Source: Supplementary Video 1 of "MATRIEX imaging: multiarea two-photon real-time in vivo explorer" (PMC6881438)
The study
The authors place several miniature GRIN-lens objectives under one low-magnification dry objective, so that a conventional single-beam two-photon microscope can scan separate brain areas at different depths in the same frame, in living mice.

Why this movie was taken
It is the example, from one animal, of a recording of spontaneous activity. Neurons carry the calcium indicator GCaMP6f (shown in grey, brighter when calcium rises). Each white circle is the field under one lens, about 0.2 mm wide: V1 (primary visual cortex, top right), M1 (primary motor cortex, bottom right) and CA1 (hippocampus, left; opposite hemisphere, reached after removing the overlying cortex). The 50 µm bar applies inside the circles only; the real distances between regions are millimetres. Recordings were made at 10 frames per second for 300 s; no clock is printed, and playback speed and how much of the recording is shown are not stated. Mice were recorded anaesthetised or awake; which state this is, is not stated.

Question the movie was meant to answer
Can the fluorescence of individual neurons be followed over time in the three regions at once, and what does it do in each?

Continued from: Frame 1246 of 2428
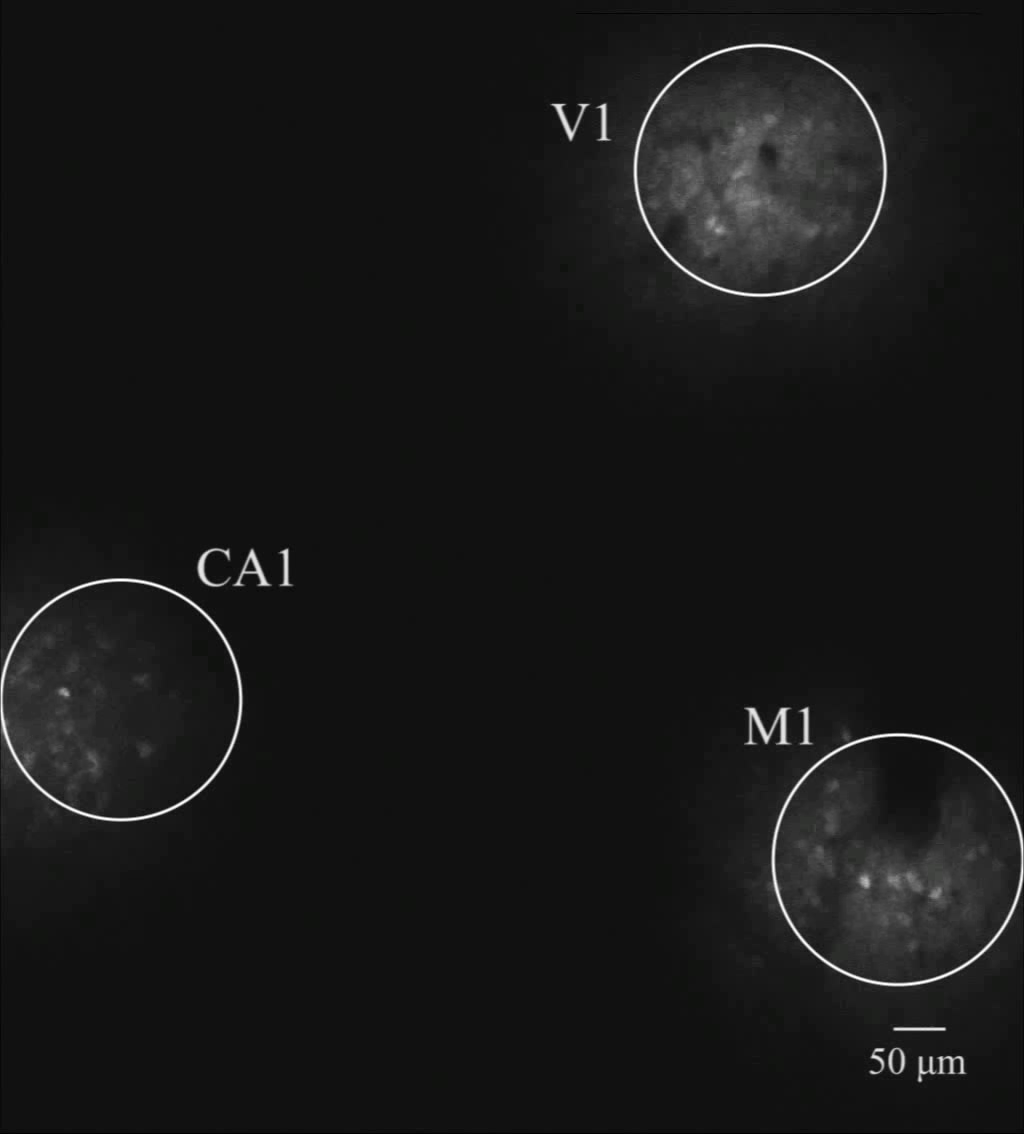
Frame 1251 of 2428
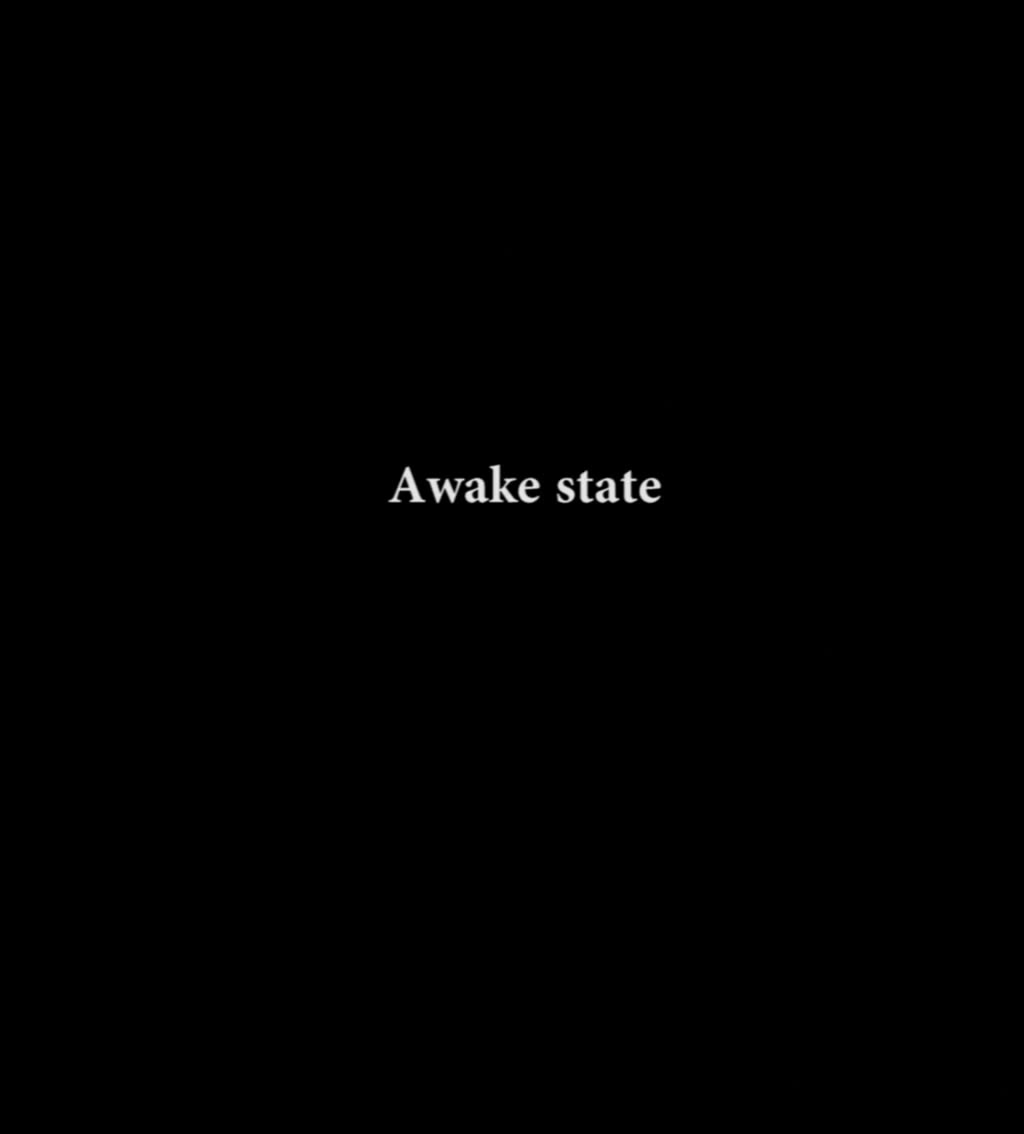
The mouse's brain state is now the variable being compared: a title card, "Awake state", replaces the tissue, so no neuron can be followed across this cut. The three regions have not fallen silent. The preceding recording was introduced by an "Anesthetized state" card, so the movie sets the two states side by side.

On those labels, the sparse V1 and M1 events and CA1's alternation between lulls and small active groups belong to anaesthesia, and should not be assumed to represent waking. In other work the two structures respond differently: high-dose isoflurane synchronised neurons in mouse cortex (PMC4830828), whereas several anaesthetics lowered spiking and decorrelated cells in mouse CA1 (PMC8016109). Wakefulness restores acetylcholine and noradrenaline release along with sensory and movement-related input, which can desynchronise cortex and change which cells fire.

The coming frames can test whether V1 and M1 become more active, whether their shared diffuse rises weaken, and whether CA1 recruits more cells. Brain movement in an awake mouse could also alter brightness, so single-cell rises will be stronger evidence than whole-field shifts.

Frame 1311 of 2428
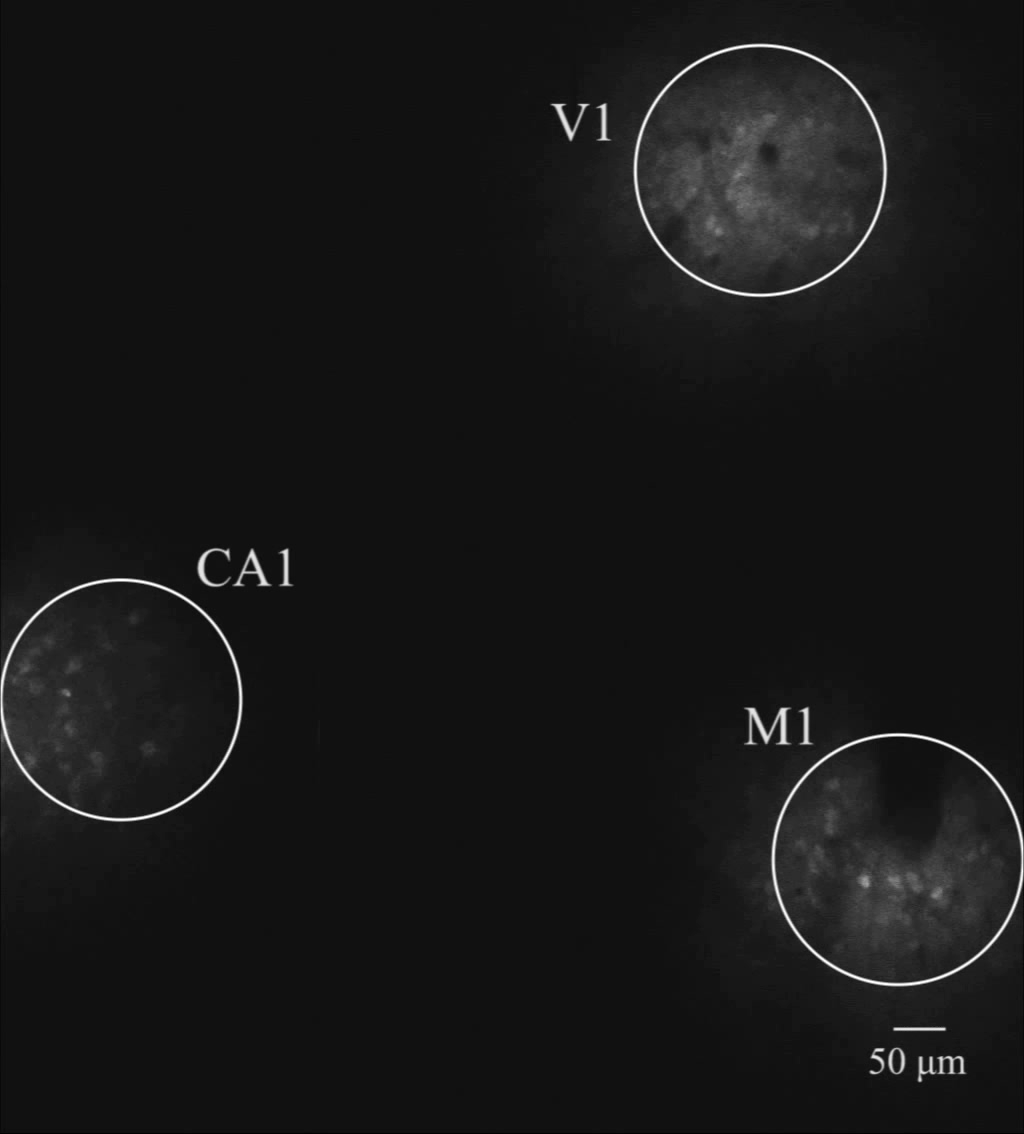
The segment labelled awake opens on what looks like the same moment of activity that began the anaesthetised one. The tissue is the same, with M1's vessel-like notch and bright row and CA1's crowded and sparse sides, but the match goes further: the particular CA1 and M1 cells that are bright and dim fit the first anaesthetised frame better than any other sampled from that recording. CA1 has many moderately dim somata, a few on the sparser side, and the same small bright spot, caught at a similar brightness.

Neurons firing spontaneously in a different brain state have no reason to return to one particular pattern. The same cells can be expected in the same places, and high indicator content would keep the M1 row and V1's adjacent pair bright, but that spot was an active cell whose brightness changed within a few frames.

One frame could match by chance. If the next events repeat those of the first segment in order, the footage has been reused and cannot report waking; if they diverge, it is a new recording of the same neurons. No effect of waking can be read from this frame.

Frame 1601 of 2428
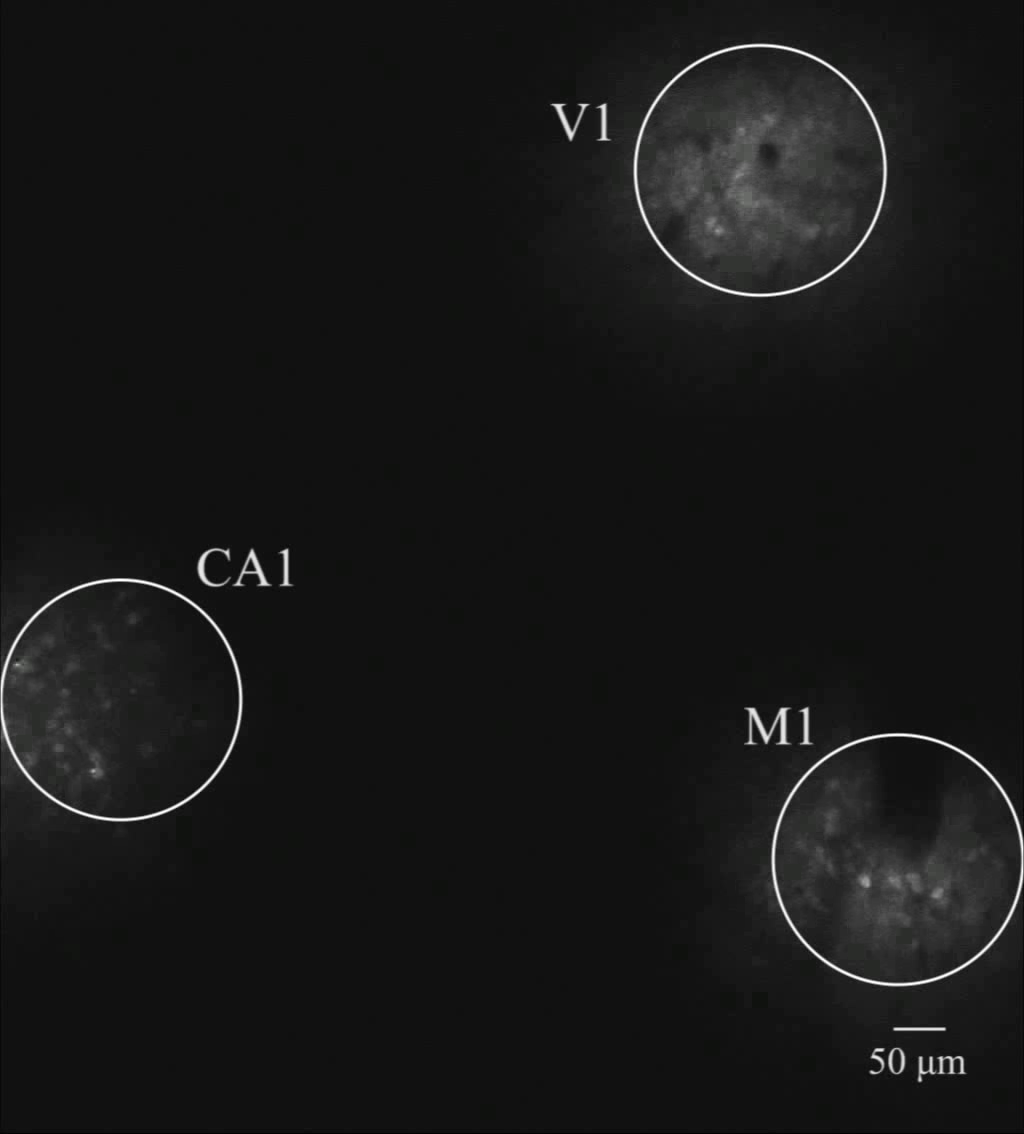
The neurons under the awake label repeat the anaesthetised recording cell by cell, so this is almost certainly the same footage. Each CA1 pattern matches the one about 1,185 frames earlier: the small bright spot flares twice, a soma near the upper margin brightens and decays slowly, a lull follows, two cluster spots flare strongly, and by the current frame a compact spot is bright again. M1's and V1's flares return at the same interval, an M1 edge soma rising by more than half and then a V1 soma by about two thirds as one soma of the M1 row brightens. The short shared rises of V1 and M1 glow return as well.

Living circuits do not do this. Even if cells keep preferred partners across states, spike-driven calcium would not reproduce the order, size and timing of unrelated events in three regions. The random image noise also matches across the gap, better than between frames five apart.

These frames are therefore no evidence about waking, and they cannot show that CA1's shifting activity survives a change of state. It is also unknown which label is right, so calling the first segment anaesthetised now rests on a card that may be wrong. The events themselves remain valid as spontaneous activity in one recording.

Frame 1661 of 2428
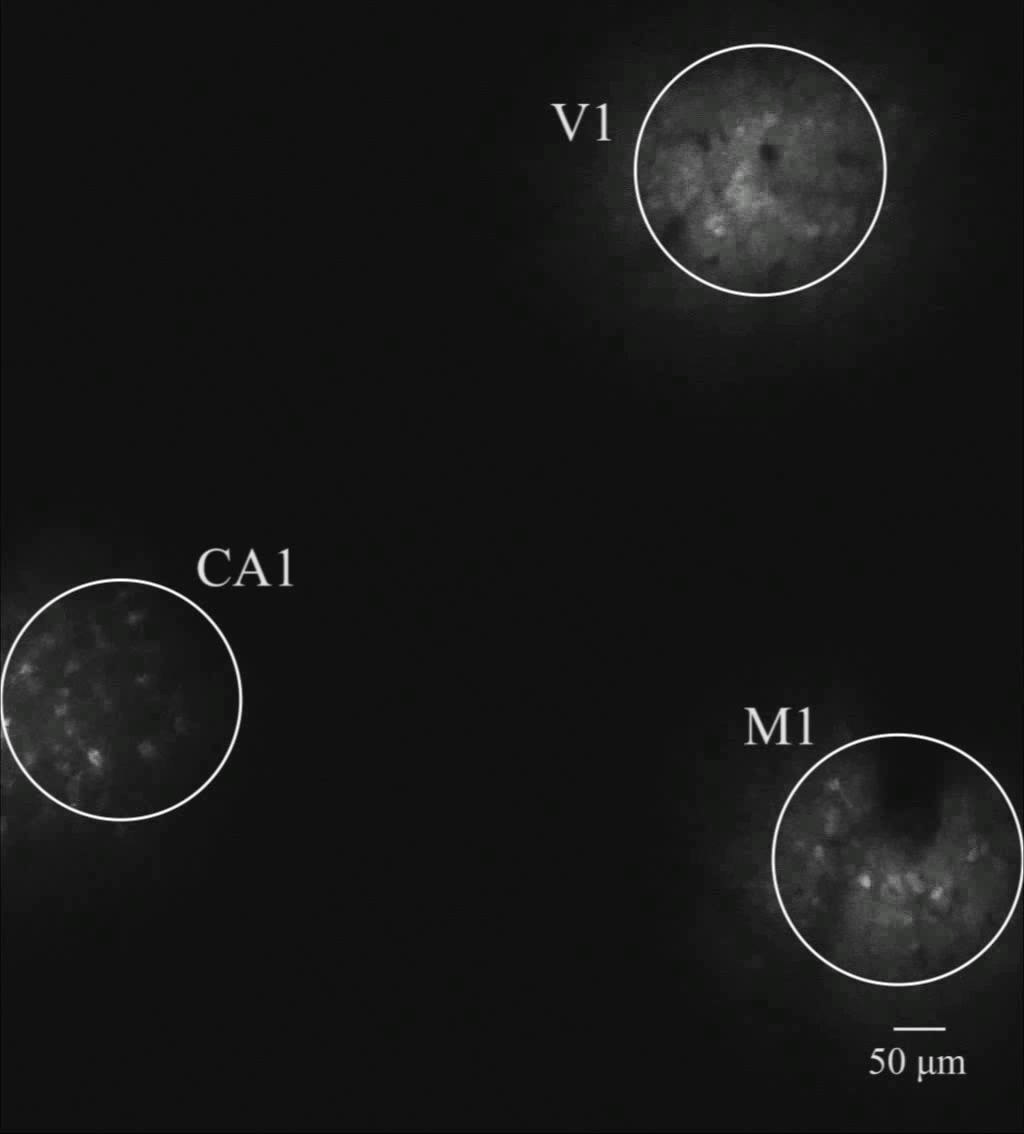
V1 and M1 brighten together at the end of this interval, in activity already recorded 1,185 frames earlier and not in a new awake response. V1's diffuse glow rises by about 6%, most in its central patch, and M1's rises as much, while CA1's rises only about 1%. Calcium probably rises across many intermingled dendrites and axons in both areas, as a shared cortical or neuromodulatory input would cause. In other work V1 neuropil fluctuates coherently over at least 200 µm, more strongly under light anaesthesia than in quiet waking (PMC5519560). One V1 soma beside the adjacent pair also flares by nearly half, so local cells take part. The vessel-like gaps and cells hold their place and almost all tissue in both areas brightens, which favours calcium over a focus shift, though a small movement in depth could still lift both.

CA1 again passes activity between cells. The compact spot fades, a soma near the upper margin flares and outlasts its neighbours, and the crowded cluster then brightens with sparser-side somata. CA1's rise precedes the cortical one, but one sequence, seen twice only because the footage repeats, cannot show that it drives V1 or M1.

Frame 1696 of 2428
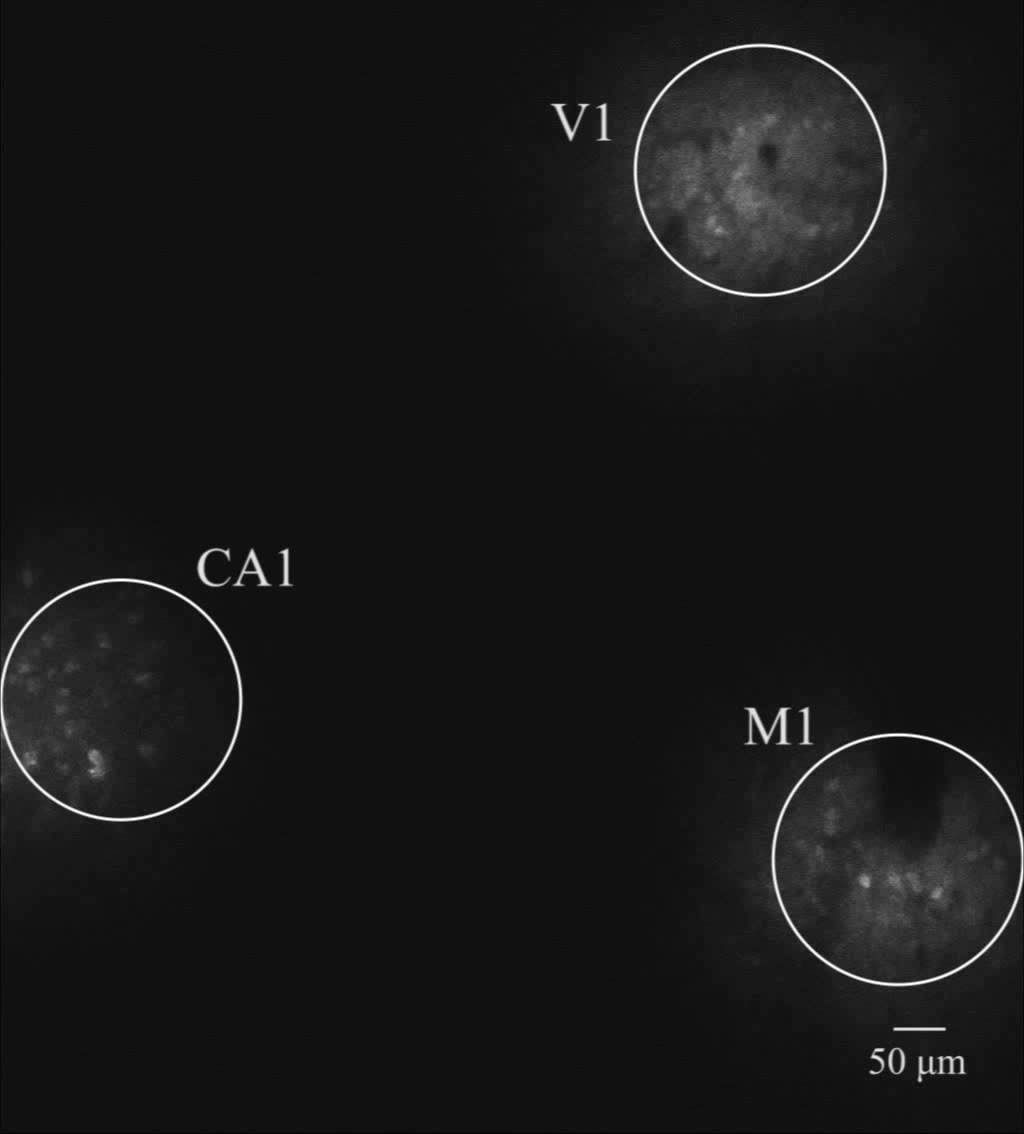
The shared brightening of V1 and M1 proves transient in both areas: V1's glow, strongest in the central patch, falls early, M1's falls with it, and each shows a second, smaller rise before settling. The V1 soma that flared beside the adjacent pair also fades. A brief calcium rise across many dendrites and axons, now being cleared, fits the repeated rise and fall better than a lasting focus shift, and the vessel-like gaps keep their place. Incoming axons could supply much of the diffuse signal, but at least one local V1 cell fired too. A common input reaching both cortical areas would explain the pairing; shared brain motion in depth is not fully excluded.

CA1 follows its own course. Somata on the sparser side brighten beside the active cluster, then dim, and the cluster spot flares again. By the end it has a bright immediate neighbour. This rebuilding while V1 settles argues against a common illumination change and shows neighbouring cells recruited in succession.

All of this repeats the earlier segment at the same interval of about 1,185 frames, so it is a second look at one event and adds no independent support for the link between V1 and M1, and nothing about waking.

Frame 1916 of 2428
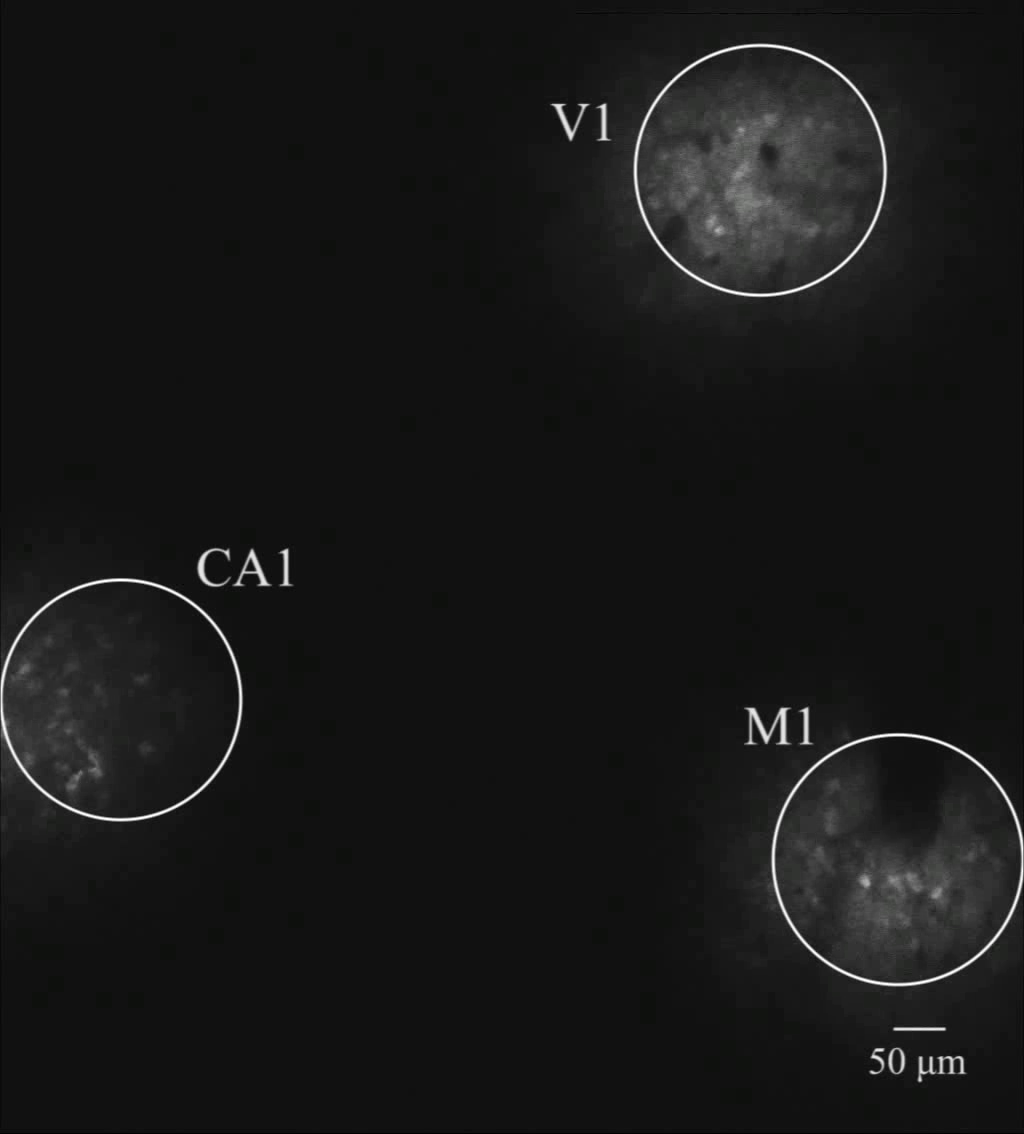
CA1 runs through a relay of activity already seen in the first segment, and its strongest event comes from a single cell. The cluster weakens and returns as neighbouring somata flare in turn, with scattered somata joining, before a soma at the field margin flares far above all others while the cluster's compact spot is low or moderate. It fades, the cluster flares again, and the field then quiets, leaving an irregular chain in the cluster, perhaps adjoining somata or a process. A burst in the marginal cell while others fall fits selective drive with local inhibition, though independent firing would look similar.

M1 repeats its edge-soma flares and then the slow event in a soma just beyond the field, which rises over the middle of the interval and fades while the row persists. This is the same cell and the same event as before, so it does not show that the neuron fires again in another state.

V1 is not quiet here. Two separate somata flare by about 40%, one early and one in the middle of the interval, and a third rises weakly late on. Cells and gaps hold their places, so these are local calcium rises and need no focus change. The interval still matches the recording about 1,185 frames earlier in all three regions.

